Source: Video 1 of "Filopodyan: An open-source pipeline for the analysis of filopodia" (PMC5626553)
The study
The authors build image-analysis software (a Fiji plugin plus R scripts) that outlines filopodia in time-lapse movies, follows each one over time, and measures its shape, movement and fluorescence.

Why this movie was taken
It is an example of the software applied to the cell type it was developed for, the growth cone of a Xenopus laevis retinal ganglion cell axon, growing from a cultured eye explant on laminin. The cell expresses GAP-RFP, a membrane marker, shown in false colour (dark blue is dim, white is bright). Overlaid outlines are drawn by the software: magenta, growth cone body; cyan, protrusions; yellow/orange, their bases; green, their tips. Numbers label the individual tracked protrusions. Single plane, HILO illumination on a TIRF microscope, one image every 2 s for about 4 min; the clock reads min:s. The scale bar is not defined for the video; the matching figure panel uses 5 µm. No treatment is mentioned for this movie.

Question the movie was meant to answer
How do the individual filopodia of this growth cone behave over time, and how well do the software's outlines and numbers follow them?

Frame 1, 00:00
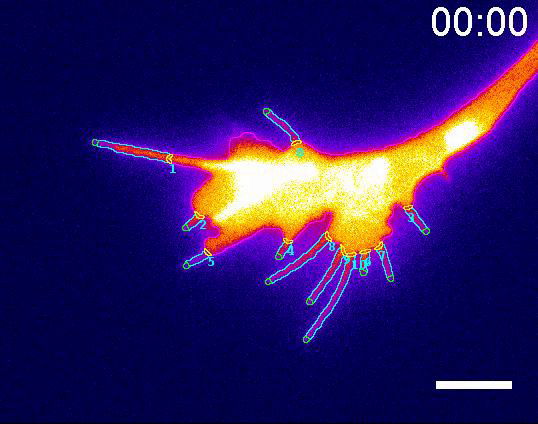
This is the tip of a retinal ganglion cell axon, a growth cone that senses its surroundings and steers the axon across laminin. From other work, its filopodia are membrane fingers around parallel actin bundles: they lengthen when actin assembly at the tip outpaces retrograde flow, and shorten when it does not. Integrins can anchor them to laminin, while branched actin spreads thin veils between them and microtubules fill the central region and shaft. GAP-RFP reports only membrane, so the actin and adhesions must be inferred.

The growth cone is already spread and polarised, with about a dozen filopodia. A long one (1) points ahead, roughly in line with the axon, while a fan of long and short ones (8 to 7) projects from one flank nearer the shaft; the opposite flank carries only filopodium 0 and a thin, dim veil. The brightest signal fills the centre and a swelling in the shaft, probably thicker, vesicle-rich cytoplasm. The mixed lengths suggest filopodia at different stages, but one frame cannot show which are growing.

The movie will test whether each behaves independently. The software places the base of 1 partway along its shaft, assigning the thicker proximal stretch to the body, so its measured length underestimates the whole process.

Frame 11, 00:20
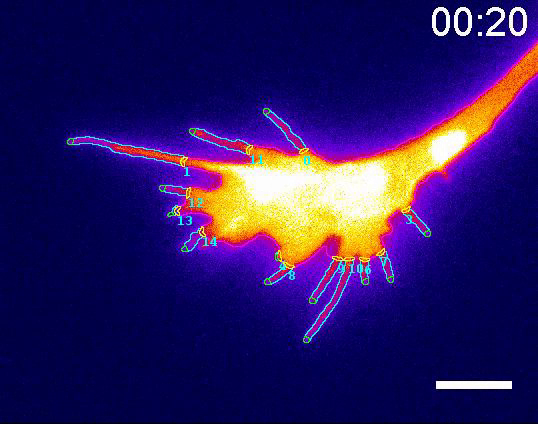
The growth cone is remodelling its front while most flank filopodia hold their tips still, so the processes do behave independently. Filopodium 1 extends its tip steadily, by roughly a third of a scale bar, presumably because actin assembly at the tip is outrunning retrograde flow. On the side of 0, the thin veil narrows to a lobe whose end blurs, then shows a sharp, straight spike (11) within one 2 s step at 00:14. So fast a change suggests that a raised veil edge or process settled onto the surface, though bundling of branched actin may contribute. At the leading edge 12 and 13 emerge. Filopodium 5 collapses on paper between 00:10 and 00:18, but a blurred streak continues beyond its marked tip at first, so it probably lifted off the laminin instead of simply withdrawing.

Filopodium 8 reads as much shorter, yet its tip has not moved: the veil has advanced along it, also engulfing 4. This fits a filopodium gripping laminin and guiding the lamella, though GAP-RFP cannot show adhesion. The lobe carrying 2 is briefly absorbed into the body before 14 appears there, possibly the same process renumbered.

The shaft swelling moves toward the growth cone, supporting mobile cytoplasm or membrane cargo.

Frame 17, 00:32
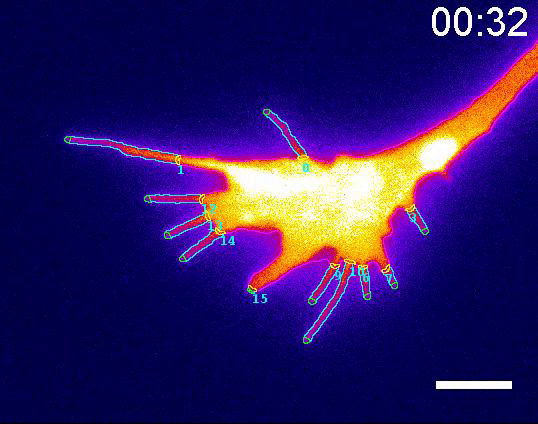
The growth cone is abandoning its unstable spike and drawing in its front veil, while one flank lobe pushes out. Process 11 swings sideways and merges with the shaft of 1 by 00:24, so it was probably weakly attached, perhaps a folding veil edge rather than a stable bundle. The tip of 1 has nearly stalled, so the jumps of its base between 00:24 and 00:30 follow the merged membrane rather than a real change in length.

At the front, 12 lengthens both ways: its tip advances while the body margin recedes. The bases of 13 and 14 retreat more than their tips advance, so much of their gain is filopodium exposed by veil withdrawal, perhaps as retrograde flow outruns branched-actin assembly.

The veil instead fills 8 to its tip and pushes beyond, supporting filopodium-guided advance; the software loses 8 and renames the lobe's tip 15. Filopodium 6 extends, while 0, 9 and 10 hold their tips, consistent with adhesion.

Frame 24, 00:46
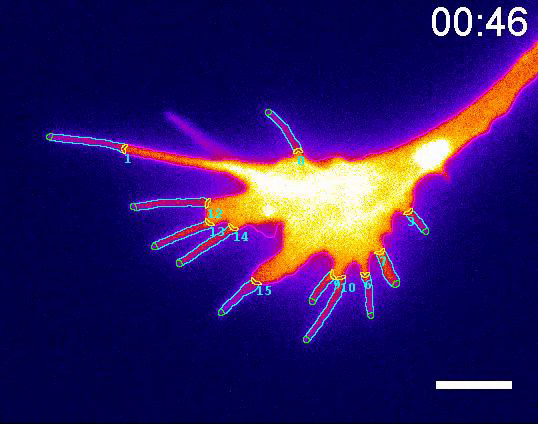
The growth cone is switching its lobe from veil spreading to filopodial growth. The lobe margin stops advancing and slips back slightly, while 15 grows steadily from its tip, about half a scale bar in 14 s, so actin assembly is probably now focused in a narrow bundle. Filopodium 1 ends its pause around 00:36-00:40 and accelerates forward; its measured length still falls, because its base is reassigned outward. Processes 12, 13 and 6 also extend. Much of 14's gain again comes from a receding base, and the cleft behind 1 deepens as the front veil withdraws. Veil instead advances along 9 and 10, whose tips stay fixed, so their shortening is not retraction.

By 00:40 a dim, blurred filopodium lies between 1 and 0, already nearly full length. It probably swung in from above the illuminated layer, since growth would have to far outpace 15's. It may be 11 peeling away from 1, making the earlier merger only temporary overlap. The software leaves it untracked.

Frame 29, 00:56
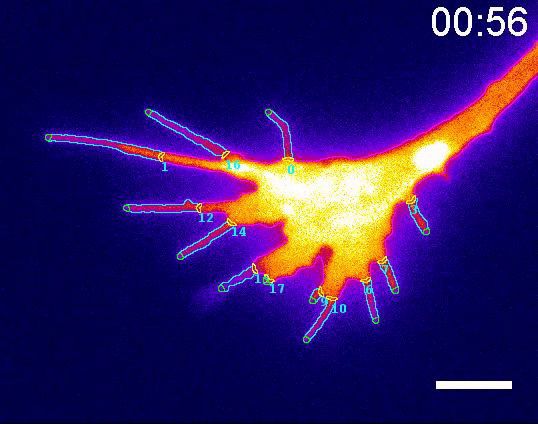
The growth cone is rearranging its filopodia mostly by swinging and merging them rather than by large changes in growth. Filopodium 13 pivots toward 12 between 00:50 and 00:52, and by 00:54 the two form one process, thicker near its base. That is too abrupt for shrinkage, and probably reflects weakly attached shafts zipping together sideways. The untracked process sharpens and is detected as 16 at 00:52, supporting the idea that it settled into the illuminated layer. Its tip shifts toward the front by about a quarter of a scale bar over the interval, half of that after 00:52.

Filopodium 0 keeps its tip fixed while its base slides forward and inward, bending the shaft into a kink, good evidence for distal anchorage. Filopodium 15 shortens abruptly on paper at 00:56, but a blurred haze continues beyond its marked tip, so its end has probably lifted out of the illuminated layer.

The tip of 1 stalls again; its measured gain is only base reassignment. Veil keeps advancing along 9 and 10 toward their fixed tips, while the new 17 is still only a small bump.

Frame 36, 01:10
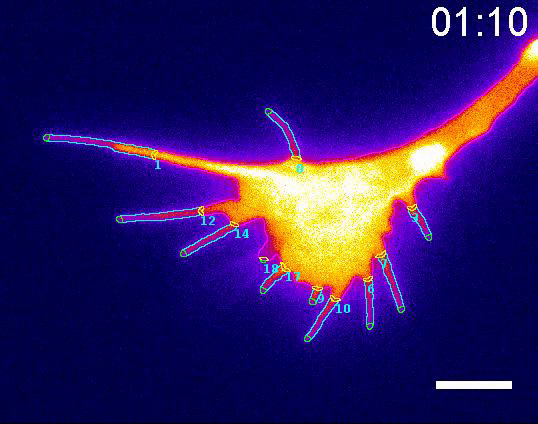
The growth cone is consolidating its clefted margin into a more continuous lamella while one filopodium folds onto a neighbour and another drops from view. The lobe of 15 and 17 draws back, and the cleft beside 9 and 10 narrows, then closes by 01:06. After about 01:00, veil also fills the clefts either side of the base of 12 and 14, reversing the earlier deepening behind 1. Branched actin is probably spreading membrane between the remaining filopodia.

Filopodium 16 leaves only a blurred streak beside 1 at 00:58, and at 01:00 the shaft of 1 becomes abruptly brighter and about a third thicker and stays so. That step is too fast for retraction and fits 16 folding onto 1 and merging with it, as 11 and 13 did with their neighbours. Filopodium 15 fades in a haze to the stub renamed 18, consistent with lifting out of the illuminated layer.

Filopodium 17, at first a small bump, persists and lengthens, partly through lobe withdrawal; 7 extends its tip by about a quarter of a scale bar. The base of 0 slides back toward the shaft, relaxing its kink around a fixed tip, which strengthens the case for distal anchorage. A second bright swelling enters view along the shaft, probably more mobile cargo.

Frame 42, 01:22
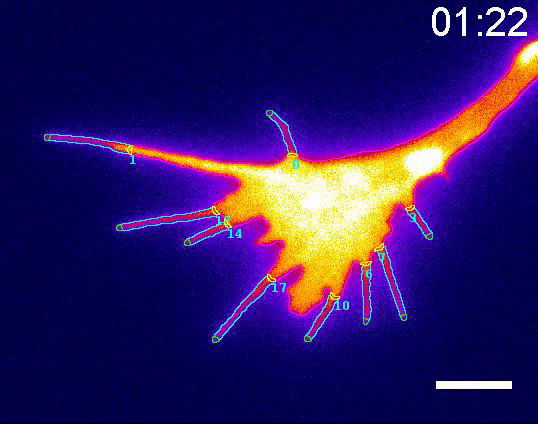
The growth cone recovers a filopodium that seemed lost, then merges it with a neighbour. Stub 18 becomes a long process in one 2 s step at 01:12, too fast for growth, so it is probably former 15 dropping back into the illuminated layer. By 01:18 it and short 17 have become one process, probably by sideways zipping as with 12 and 13. The software keeps the label 17, so that jump in length is an identity switch; only slight tip extension follows.

Beside it, veil overtakes the tip of 9 and swells into a blunt lobe, as it did along 8, suggesting local branched-actin assembly guided by a filopodium. Elsewhere the margin draws back around 6 and 12, exposing more shaft, and it becomes scalloped between 14 and 17. Filopodia 12 and 14 swing toward each other, while 7 extends slightly. The tip of 1 stays put, as 0's nearly does while its base slides forward again. Both shaft swellings creep toward the growth cone.

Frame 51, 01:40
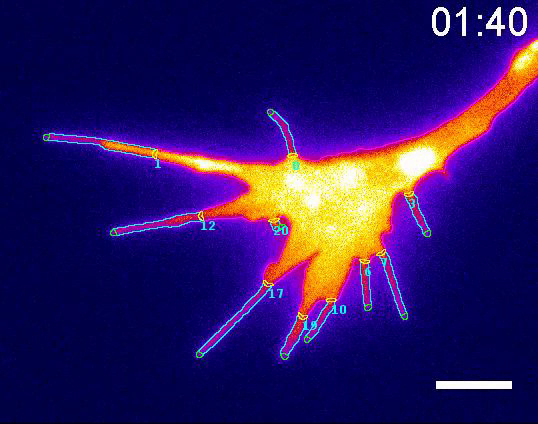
The growth cone converts another veil lobe into a filopodium and zips weakly held processes into neighbours. The blunt lobe over 9 tapers by 01:28 and becomes 19, whose tip has advanced about half a scale bar, passing the fixed tip of 10. As with 15, this suggests broad branched-actin assembly giving way to a focused bundle.

Filopodium 14 swings against 12 and merges by 01:34, leaving a thicker proximal shaft; the tip of 12 advances only slightly. A short spike swings toward 17 and joins its base by 01:36, which probably explains the bulge there. Number 20 marks the edge of the resulting notch, not a convincing filopodium. Filopodium 17 itself extends by roughly a quarter to a third of a scale bar.

Filopodium 6 genuinely shortens: its tip withdraws while its base barely moves, so retrograde flow is probably outrunning assembly there. The tips of 1 and 0 hold, but a bright patch builds in the proximal shaft of 1, perhaps cytoplasm or membrane cargo entering it, or local thickening.

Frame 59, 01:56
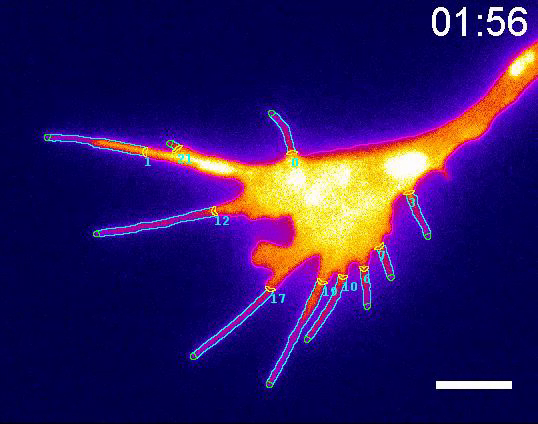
The growth cone is withdrawing the veil between its flank filopodia while extending some and collapsing another. The lobe behind 19 and 10 recedes by up to half a scale bar, probably because retrograde flow now outruns branched-actin assembly. The tip of 19 advances about 0.4 of a scale bar, so more than half its measured gain is exposed shaft; 10 lengthens purely this way, its tip fixed, which supports distal anchorage.

Filopodium 7 reverses its earlier extension: its tip pulls back half a scale bar between 01:42 and 01:50, then stops. So fast a retraction with a definite end suggests loss of tip adhesion, then renewed grip. Neighbouring 6 stops shortening, so control remains local. Filopodium 12 resumes growth after about 01:48.

A blunt lobe swells beside the base of 17. In the notch next to it, 20 juts out as a stubby spike, up to about a quarter of a scale bar, around 01:44-01:46 and is gone by 01:48, so it was a very brief protrusion. The bright patch in 1 shifts toward the body, weakening the idea of cargo entering it and fitting rearward transport. Number 21 is only a small bump so far.

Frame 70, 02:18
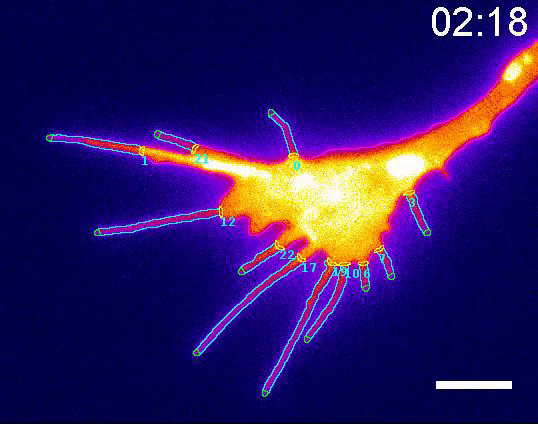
The growth cone is redistributing its lamella, withdrawing it from the bases of the flank filopodia while filling the front. The base of 17 retreats more than half a scale bar while its tip stays nearly still, so its gain is exposed shaft, consistent with anchorage against retrograde flow; 10 behaves likewise, and 19 adds only slight tip growth. Conversely, veil spreads between 1 and 12, and the cleft behind the blunt lobe closes around a dim gap at 02:08, sealed by about 02:14. A bright streak there may be folded or overlapping membrane.

That lobe narrows into 22, a third lobe-to-filopodium conversion, though much of its length comes from lobe withdrawal. Number 21 proves a real filopodium: its tip advances about 0.2 of a scale bar while its base slides back along 1, perhaps by peeling or rearward flow.

Filopodium 6 resumes shortening abruptly between 02:00 and 02:04, so its stop was only a pause, while 7 holds. The bright patch in 1 elongates into the body, favouring rearward transport.

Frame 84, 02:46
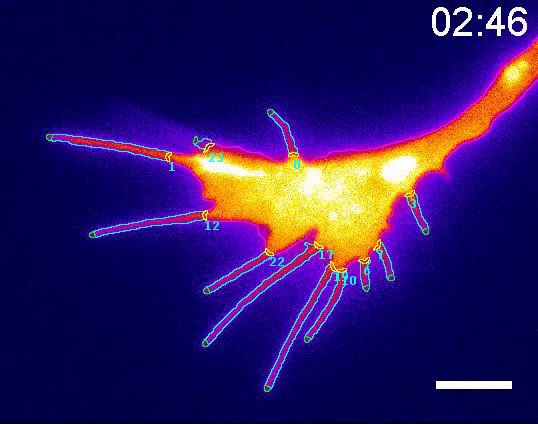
The growth cone is rebuilding its front lamella while replacing filopodia along it. By 02:28 the scallops between 12 and 22 have filled into a smooth edge, and veil advances with the base of 12 until about 02:42 before slipping back, so branched-actin assembly is probably gaining only briefly. The tip of 22 grows steadily by half a scale bar. Its base first recedes, then moves outward as veil spreads along it after 02:36, again suggesting filopodium-guided advance. Beside it, the tip of 17 withdraws slightly, ending its apparent anchorage.

Filopodium 21 advances its tip by about 0.3 of a scale bar, then from 02:34 is only a broad haze. Such sudden, persistent blurring fits lifting off the surface, not retraction; 23 marks the base of this haze rather than a new filopodium.

Filopodium 1 holds its tip while its thick proximal shaft thins. The bright patch there pushes tipward by about 0.3 of a scale bar until about 02:32, then slips back by 02:46. With no net rearward shift, this weakens my earlier case for rearward transport.

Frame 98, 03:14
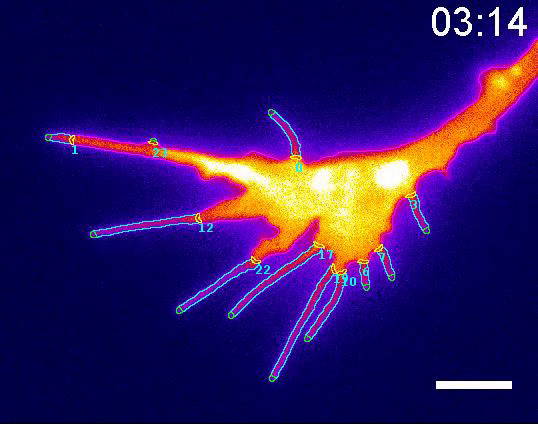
The growth cone withdraws its rebuilt front lamella, leaving 1 and 12 flanking a deep cleft. The margin between them throws out a dim, short-lived lobe around 02:56-03:00, then falls back by about half a scale bar in all, as if retrograde flow has overtaken branched-actin assembly. The tips of 1 and 12 hold, consistent with adhesion.

The haze beside 1 sharpens into a long filopodium by 02:58, so 23 is probably former 21 settling back onto the surface. It then swings against 1 and zips together from the base outward by 03:14, so the collapse in both measured lengths is neither retraction nor loss.

Neighbours 22 and 17 do opposite things: 22 extends nearly half a scale bar and then stalls, while 17 withdraws about half, fastest at 02:56-03:04, around a fixed base, so assembly is controlled filopodium by filopodium. The shaft bulges around its distal swelling by 03:10, perhaps deformed by passing cargo.

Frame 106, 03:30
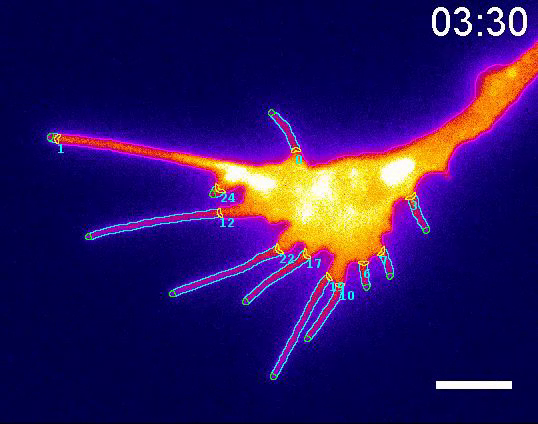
The growth cone is retracting its front veil into a compact body while anchored filopodia keep their ends out. The margin behind 12 and 22 recedes by about a third of a scale bar, the lobe of 22 mostly after 03:20, probably because retrograde flow outruns branched-actin assembly. The tip of 12 barely advances, so most of its gain is exposed shaft. Filopodium 22 instead swings toward 12 until about 03:22, suggesting its tip is loosely held.

Neighbouring 17 keeps shortening by true tip withdrawal, about a quarter of a scale bar, and the cleft between their bases closes by 03:20. Veil creeps outward again along 10 and around 0, whose tips stay fixed.

Process 23 is fully merged with 1. The bright patch in 1 moves back toward the body along with the bump that becomes 24, reviving the case for rearward flow. The distal shaft bulge persists as its bright spot fades, weakening my idea that cargo deforms it.

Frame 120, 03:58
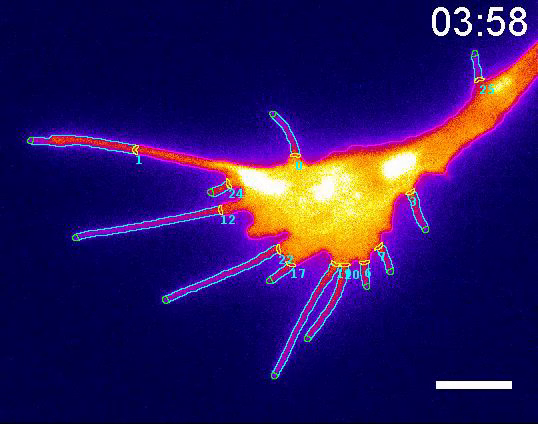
The growth cone renews its front after about 03:48, while flank veil withdraws. The long-stalled tip of 1 then advances by about a quarter of a scale bar as a thin extension beyond its thicker shaft, perhaps one bundle outgrowing its zipped partner. Filopodium 12 gains nearly as much and 22 slightly, while a blunt lobe spreads between them. Their shared timing suggests a local boost in actin assembly on top of independent control.

Filopodium 17 loses about 0.4 of a scale bar, mostly by tip withdrawal before 03:48, then nearly stops. The lobe behind 19 and 10 recedes while their tips stay fixed, again fitting anchorage.

Along the shaft, the bulge collapses and 25 grows from that region, so it was probably a small veil rather than cargo-driven swelling. Veil fills the cleft behind 24, now a short, persistent process. The bright patch of 1 passes farther into the body, supporting rearward flow. Most of the measured jump in 1 is base reassignment.

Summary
This retinal ganglion cell growth cone explores laminin with filopodia while a lamella spreads and withdraws between them. From other work, actin bundles drive filopodia, branched actin spreads veil, and retrograde flow and adhesion set what persists; GAP-RFP shows only the membrane. Filopodium 1 extended until about 00:46, largely stalled, then advanced again after 03:48, gaining about 0.85 scale bar overall. Veil lobes tapered into filopodia 15 (00:32-00:46), 19 (by 01:28) and 22 (about 02:18). Neighbouring processes merged sideways: 11 with 1 by 00:24, 13 with 12 by 00:54, 16 with 1 by 01:00 (probably), 18 with 17 by 01:18, 14 with 12 by 01:34, and 23 with 1 by 03:14-03:30. Such lateral drift and fusion is known elsewhere and depends on retrograde flow (PMC7296148), so weak attachment need not be the only cause. The front lamella filled in from 02:18, withdrew between 02:46 and 03:30, then partly renewed. Filopodium 17 retracted about 1.2 scale bars after 02:46. The tips of 10 and 3 barely moved throughout. The growth cone body did not advance overall, so this was remodelling in place rather than net outgrowth.

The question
The movie answers both halves partly. Filopodia behave largely independently: 22 extends while neighbouring 17 retracts (02:46-03:14), and 6 and 7 shorten at different times. Late growth of 1, 12 and 22 (after 03:48) hints at some shared control. The outlines fit isolated filopodia well, and 0, 1, 3, 6, 7 and 10 keep their numbers throughout. Tracking fails at merging, blurring and veil advance: 8 is lost (00:32), one process goes untracked (00:40-00:50), 16 vanishes on joining 1 (01:00), 18 merges under label 17 (01:18), and one process is probably renumbered from 21 to 23 after blurring (02:34-02:42). Length often reports base placement or veil movement, so tip position is the safer growth measure, except where a tip blurs out of the illuminated layer. One cell gives no error rate.

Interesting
First, the tip of 10 stays fixed while veil advances along its shaft (00:32-01:40) and later withdraws, so measured length falls and recovers without tip movement. Tip adhesion could make it a rail for lamella; I am confident of the motion, moderately of adhesion. In fibroblasts, filopodial integrin adhesions elongate when an advancing lamellipodium overruns them (PMC4167701). Imaging labelled integrin or vinculin, or blocking integrins, would test it; paxillin may be a poor marker, being undetected in some hippocampal filopodia (PMC3765352).

Second, broad lobes repeatedly taper into filopodia (15, 19, 22), suggesting branched actin is converted to bundles. I am moderately sure for 15 and 19, less for 22, where lobe withdrawal contributed. Co-imaging Arp2/3 and fascin, with acute Arp2/3 inhibition, would test this.

Third, the bright shaft swelling moves toward the growth cone mainly before 01:40, then slows and stops at its neck by about 02:50, while the leading spot of a second swelling advances in steps and has nearly stalled after about 03:10. This might be membrane cargo halted where microtubules splay, or just thicker cytoplasm; I have low confidence. Vesicle, microtubule and cytoplasmic volume markers would distinguish these.

